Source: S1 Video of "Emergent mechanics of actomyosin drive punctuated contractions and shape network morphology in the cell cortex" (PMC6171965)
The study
The authors build a two-dimensional computer model of actin filaments and non-muscle myosin II motors in the thin cell cortex, and compare simulated arrays with live imaging of F-actin in Xenopus laevis embryonic cells.

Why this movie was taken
It is live reference material for the model, not a simulation. It shows a gastrula-stage Xenopus laevis animal cap explant, with no perturbation mentioned. There are two greyscale panels: left, the apical cortex (labelled "Animal Cap Explant Apical Surface"); right, the basal cortex (labelled "Basal Surface"), from the same tissue at the same time. Brighter signal means more F-actin. The F-actin probe is not stated for this movie. The caption links it to Fig 1A, described as neural epithelium, but the labels say animal cap; related figure panels show explants cultured on fibronectin-coated glass or against clean glass, and which applies here is unsure. There are 30 frames; the printed clock ends at 580 sec and is hard to read in the first frame, but about 20 s per frame from 0 would fit. No scale bar is visible.

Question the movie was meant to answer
How is F-actin arranged at the apical and basal surfaces of these cells, and how, if at all, does it change over time?

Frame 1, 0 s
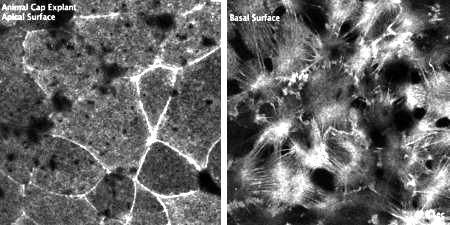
This tissue from a gastrula-stage frog embryo carries two very different actin cortices on its outer and inner faces. At the apical face of the outer epithelium, a thin F-actin mesh lies under the membrane and joins a denser belt at the cell-cell junctions; at the basal face, actin normally supports adhesion and protrusion against matrix or other cells. The animal cap has a superficial epithelium over one or more deep layers (PMC4865533), so the two panels may show different cells rather than two ends of the same ones. In both, non-muscle myosin II pulls on filaments while polymerization and disassembly renew them, so architecture depends on contraction, crosslinking and turnover.

At this moment the apical cortex is a fine, nearly even speckle within each cell, with F-actin concentrated along junctions and brightest where several cells meet, as expected of a tension-bearing belt. Apical areas and medial brightness differ between neighbours. The dark patches probably mark pigment, yolk or membrane out of the focal plane rather than missing cortex.

The basal cortex is far less uniform: the cells have gathered F-actin into dense patches, long parallel bundles, fine spikes fanning from bright foci, and ruffled edges, separated by actin-poor areas. The bundles resemble stress fibres and the spikes filopodia or retraction fibres, but myosin and adhesions are unlabelled, and one frame cannot show contraction or turnover.

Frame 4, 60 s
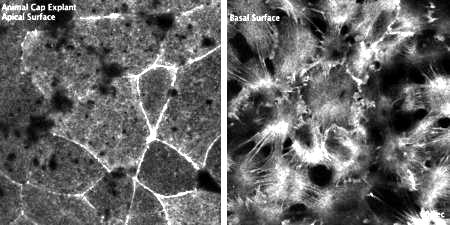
The cells remodel their basal actin within a minute while the apical junctional belt holds its shape. On the basal side, a dense F-actin patch beside an actin-poor gap stays bright to 20 s, weakens slightly by 40 s and has lost nearly half its signal by 60 s, leaving faint parallel filaments. Over the same period the region behind it brightens by about a fifth into a compact focus with spikes radiating from it. Bright clumps at the upper left edge of the central basal cell also disperse, while its opposite edge becomes more ruffled.

Loss in one place and gain in the adjoining one suggests local disassembly and new assembly, possibly with myosin drawing filaments into the focus; without a myosin marker, contraction and polymerization cannot be separated. Most of the change falls between 40 and 60 s, when both surfaces change more than in any other step, so a longer interval or a small stage or focus move may exaggerate its speed. Nearby bundles and the curved actin rim below the central cell persist, so defocus alone is unlikely.

Apically, junctions and vertices barely move, and the medial speckle changes only in fine detail. A stable belt does not mean static filaments: they may turn over without changing the belt's shape.

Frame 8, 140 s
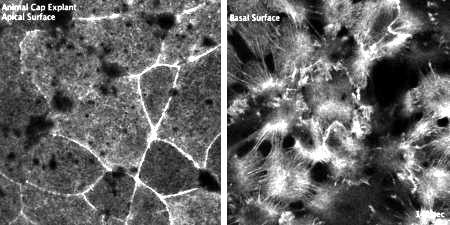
The basal cells keep redistributing F-actin, most clearly where the central cell faces its neighbours across an actin-poor gap. By 100-120 s the faint F-actin in the upper part of this gap is largely gone, and the neighbour beyond it now shows a rounded, better-defined edge. Retraction of a thin lamella would explain this; local disassembly, or membrane lifting out of focus, would look similar.

On the near side, the central cell extends a small fan of spiky F-actin by 100 s, which then merges into a dense clump along that margin, suggesting local protrusion and ruffling. Below, the curved rim loses its far limb while its peak stays sharp, and a round actin-poor hole beneath it shrinks by about a fifth. On the opposite side, the bundle-bearing focus stays bright, though its dense core covers less area, and its filaments remain. Arrays are thus partly dismantled within tens of seconds, probably by turnover with uneven myosin pulling, though neither is measured here.

Apically, the junctional network keeps its connections, but one border is changing shape: the upper edge of the small, dim cell below the central vertex, nearly straight at first, begins to bow outward. This could reflect slightly lower tension along that border or slow apical expansion of the cell.

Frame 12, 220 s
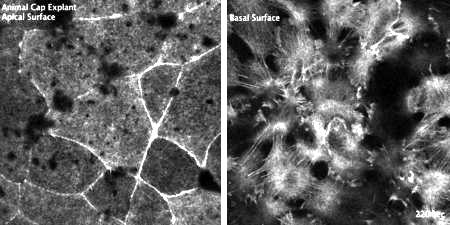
The basal cortex keeps replacing one F-actin arrangement with another while parts of its framework outlast the exchange. The dense patch in the cell with parallel bundles opens by 200 s into a paler centre with a brighter surround and fine filaments at its edge. The compact focus above it stays bright until about 180 s, then loses more than half of its dense core by 220 s, yet its bundles still span the gaps. Bundles therefore outlast the dense patches here, perhaps because crosslinking or adhesion stabilizes them.

F-actin also thins in the bright band below the curved rim and builds up along the rim's near side by 220 s, while the round hole beneath keeps closing, by about a quarter over this interval. The rim's far limb is partly visible again, so its earlier loss was not lasting. Ruffled clumps at the central cell's upper left margin give way to short spikes, suggesting local reorganization; local assembly, flow and height changes remain possible.

Apically, the junctional network keeps its layout while the border of the dim cell bows a little further outward. The medial mesh keeps a similar average brightness in most cells, but its individual speckles are progressively replaced, as expected of a cortex whose filaments renew inside a constant frame.

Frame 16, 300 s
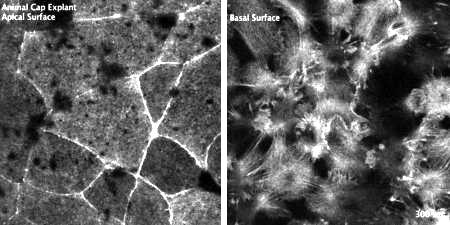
The basal cells now push new F-actin into spaces that were poor in it, while older dense arrays break down. In the gap beside the curved rim, small puncta appear by 280 s, and by 300 s a ring of short spikes and ruffles crowds its margin. This speed suits local polymerization in small protrusions, though membrane descending into focus could contribute. The hole below lengthens but no longer closes, and a comb of parallel spikes forms beside it.

The compact focus finishes its decline, its dense core gone by 280 s, as a rounded, ruffled clump grows next to it; disassembly with separate assembly, or transfer of filaments, would fit. Its bundles remain, again outlasting the focus. The central cell also gains a thin, smooth, inward-curved actin edge toward the large gap, probably a margin under tension between attachments.

Apically, F-actin builds up as a small fan on the flank of one vertex of a wedge-shaped cell, spreading into its large neighbour and brightening by roughly a fifth. This probably marks medial filaments gathering where several junctions pull, although myosin is not shown. The upper border of the dim cell continues to bow outward, so this cell's outline keeps changing while the network around it stays connected.

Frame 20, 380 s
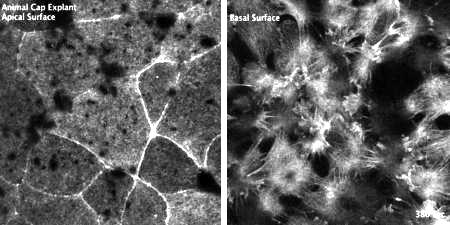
The basal cells are turning ruffled, protrusive margins into more focused arrays. Beside the curved rim, the ring of ruffles and spikes sends spikes outward by 340-360 s; its dip at 320 s is shared by the whole basal field and is probably focus. By 380 s much of its far side has faded, leaving a dense, branched F-actin focus with radiating filaments, and the hole below it has reopened by about two fifths. Myosin drawing filaments inward, as in asters elsewhere, could do both, but so could selective disassembly of the ring. The curved rim, sharp until 360 s, also weakens, so even this long-lived structure can be dismantled.

The smooth edge facing the large gap is lost early, and a ruffled clump grows there, suggesting renewed protrusion. Nearby, a rounded clump gives way to a fan of parallel spikes. In the cell with parallel bundles, the actin-poor centre becomes sharper within its rosette while the side bundles persist.

Apically, the wedge-shaped cell redistributes its belt: F-actin gathers into a small triangle at its top vertex while its right-hand junction breaks up toward the neighbouring vertex. Gain and loss a few micrometres or less apart, within one cell, may reflect local reorganization; a tilted membrane could still hide part of the junction. The remaining vertices barely move.

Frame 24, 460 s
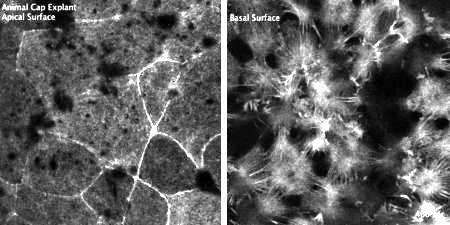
The basal cells are converting ruffled F-actin into aligned bundles within about 40 s. At the margin facing the large gap, the ruffled clump breaks into streaks by 400 s, becomes a tapered set of spikes at 420 s, and forms sharp parallel bundles by 440 s that remain, though weaker, at 460 s. Crosslinking and myosin tension between attachments could align filaments this way, but new assembly of parallel filaments would look similar.

Deeper in the cell group, an arched F-actin band sharpens until 440 s; its left limb then splits into short spikes while a dense patch brightens beside its other limb. The branched focus below outlasts these changes, so some dense foci survive longer than the earlier one that faded. The rosette keeps its actin-poor centre.

Apically, the wedge-shaped cell assembles or gathers F-actin in a local burst. Signal on its right-hand junction rises by about 60% between 380 and 420 s, and its medial mesh then brightens by about a third by 460 s while the two large neighbours stay nearly constant, so a general focus change cannot explain it. In this epithelium, medial-apical F-actin waves have been reported (PMC6424563), and this may be one such pulse. The junction running from this cell's upper right corner dims meanwhile, as do lower-left junctions, and the vertices barely move.

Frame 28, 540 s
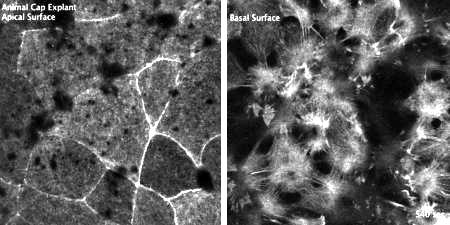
The basal cells dismantle the aligned bundles they had just built and spread F-actin into broader meshes and small new protrusions. The bundles facing the large gap fade from 480 s and are essentially gone by 520 s, so alignment there lasted between one and two minutes. The dense patch beside the arched band disperses from 500 s into a finer mesh, while a neighbouring ruffled margin becomes a rounded, mesh-filled area with a bright edge, probably a spreading lamella driven by branched assembly. On the opposite side of the group, short spikes become leaf-shaped F-actin patches in an actin-poor space, consistent with small protrusions touching down, although membrane entering focus would look similar.

The branched focus persists and broadens into a fringe of spikes; the arched band's left limb gathers into a dense streak, then partly thins.

Apically, the burst in the wedge-shaped cell subsides: its medial mesh peaks at about 480 s and then weakens, and its right-hand junction returns to its earlier brightness by 540 s, so the pulse ran its course in two to three minutes. The lower-left junctions regain brightness by 500 s, although the upper border of the lower-left cell frays again at one end by 540 s. The junction at the wedge cell's upper right stays faint and broken. The network otherwise keeps its layout.

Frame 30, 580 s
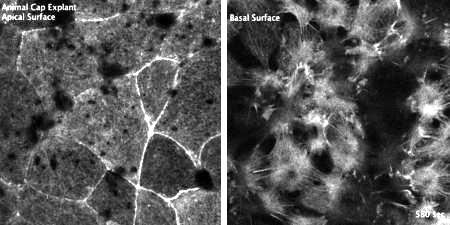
The basal cells are still exchanging one F-actin array for another as the movie ends. Across the large gap, a neighbour's broad patch, brightening over the preceding minutes, peaks at 560 s and condenses into a compact, star-like focus with radiating spikes by 580 s. Myosin pulling filaments inward could produce this, as could loss of the surrounding mesh; in the same study's dorsal mesoderm movie, a similar star-like focus is rich in myosin II while bright ruffles are poor in it, which makes the first reading likelier. The rounded, mesh-filled area loses its bright outer edge while a thin curved bundle and fine crossing filaments appear inside it, which weakens my reading of a steadily spreading lamella. The leaf-shaped patches shrink by 580 s, as expected of brief protrusions, though lifting out of focus would look similar. The arched band thins into finer parallel filaments, and the branched focus persists but loses much of its fringe.

Apically, the wedge-shaped cell's mesh has nearly settled back, but one end of the lower-left cell's upper border is lost among fine streaks and the junction at the wedge cell's upper right remains faint. Over nearly ten minutes, the apical cortex thus keeps its cell layout while its mesh and some junctions change locally, and the basal cortex repeatedly rebuilds patches, foci, bundles and meshes within tens of seconds to minutes. Filament turnover and myosin activity remain unmeasured.

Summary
The tissue carries two different F-actin cortices on its outer and inner faces, possibly in different cell layers. Apically, a fine medial mesh spans each cell and joins a denser junctional belt. From 0 to 580 s the network keeps its layout and its vertices shift only slightly, but it is not inert: the upper border of one dim cell bows outward (60-300 s), a fan of F-actin gathers at a vertex (220-320 s), and a wedge-shaped cell shows a junctional, then medial F-actin pulse (380-540 s). Some junction losses recover, favouring focus changes, but one junction stays faint from about 440 s to the end. Basally, the cells repeatedly build and dismantle patches, foci, bundles, ruffles and spikes. A lamella-like area is lost beside a widening gap by 120-140 s. A compact focus fades between about 180 and 280 s while its bundles persist. A ring of ruffles and spikes (300 s) gives way to a branched focus (380 s), and a ruffled clump becomes parallel bundles (400-440 s) that are gone by 520 s. A neighbour's patch becomes a star-like focus by 580 s. In other cells, assembly, disassembly, crosslinking and myosin II pulling together set such arrays. That balance probably differs between the two faces here, but only F-actin is visible.

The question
Apical F-actin forms a fine medial mesh bounded by bright junctions; the cell layout persists while the speckles within it are replaced over minutes and local pulses pass through. Basal F-actin is uneven and changes between patches, foci, bundles, spikes and meshes within tens of seconds to minutes, although some structures last for several minutes. The contrast therefore lies mainly in large-scale architecture: the fine apical mesh changes about as fast as fine basal texture, though compression and noise may add to this. The 0, 300 and 580 s frames show the contrast; 300-380 s and 400-520 s show basal conversions best, and 380-480 s the apical pulse. The movie answers the descriptive question clearly for this explant, but the cause only partly: it measures neither filament turnover, myosin nor adhesion, and basal height changes could mimic some assembly or loss. The unusually large change between 40 and 60 s should not be used to time events.

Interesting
1. One wedge-shaped apical cell pulses: its right-hand junction brightens by about 60% by 420 s, its medial mesh by about a third by 480 s, then both subside, while its two large neighbours stay nearly constant. This may resemble the medial-apical F-actin waves reported in gastrula epithelium (PMC6424563). Fairly sure of the local pulse, unsure of its cause. Test: image myosin II and active Rho with F-actin, and inhibit ROCK.

2. Basal bundles differ in lifetime: some outlast their focus, whereas those facing the gap last one to two minutes. Adhesion or crosslinking may stabilize the former. Fairly sure of the difference, unsure of the mechanism. Test: image paxillin, alpha-actinin and myosin II alongside F-actin, then cut bundles by laser to compare tension.

3. The dim apical cell below the central vertex loses about 30% of its medial signal while most of the field falls about 10%, and its upper border bows outward. Expansion diluting its mesh could explain part of this; lost F-actin, apical height or uneven probe could explain the rest. A second small cell nearby is equally dim for most of the movie, so dimness alone is not special. Moderately sure of the change, unsure of the cause. Test: ratio imaging against a membrane marker, and laser cuts of the bowed border.

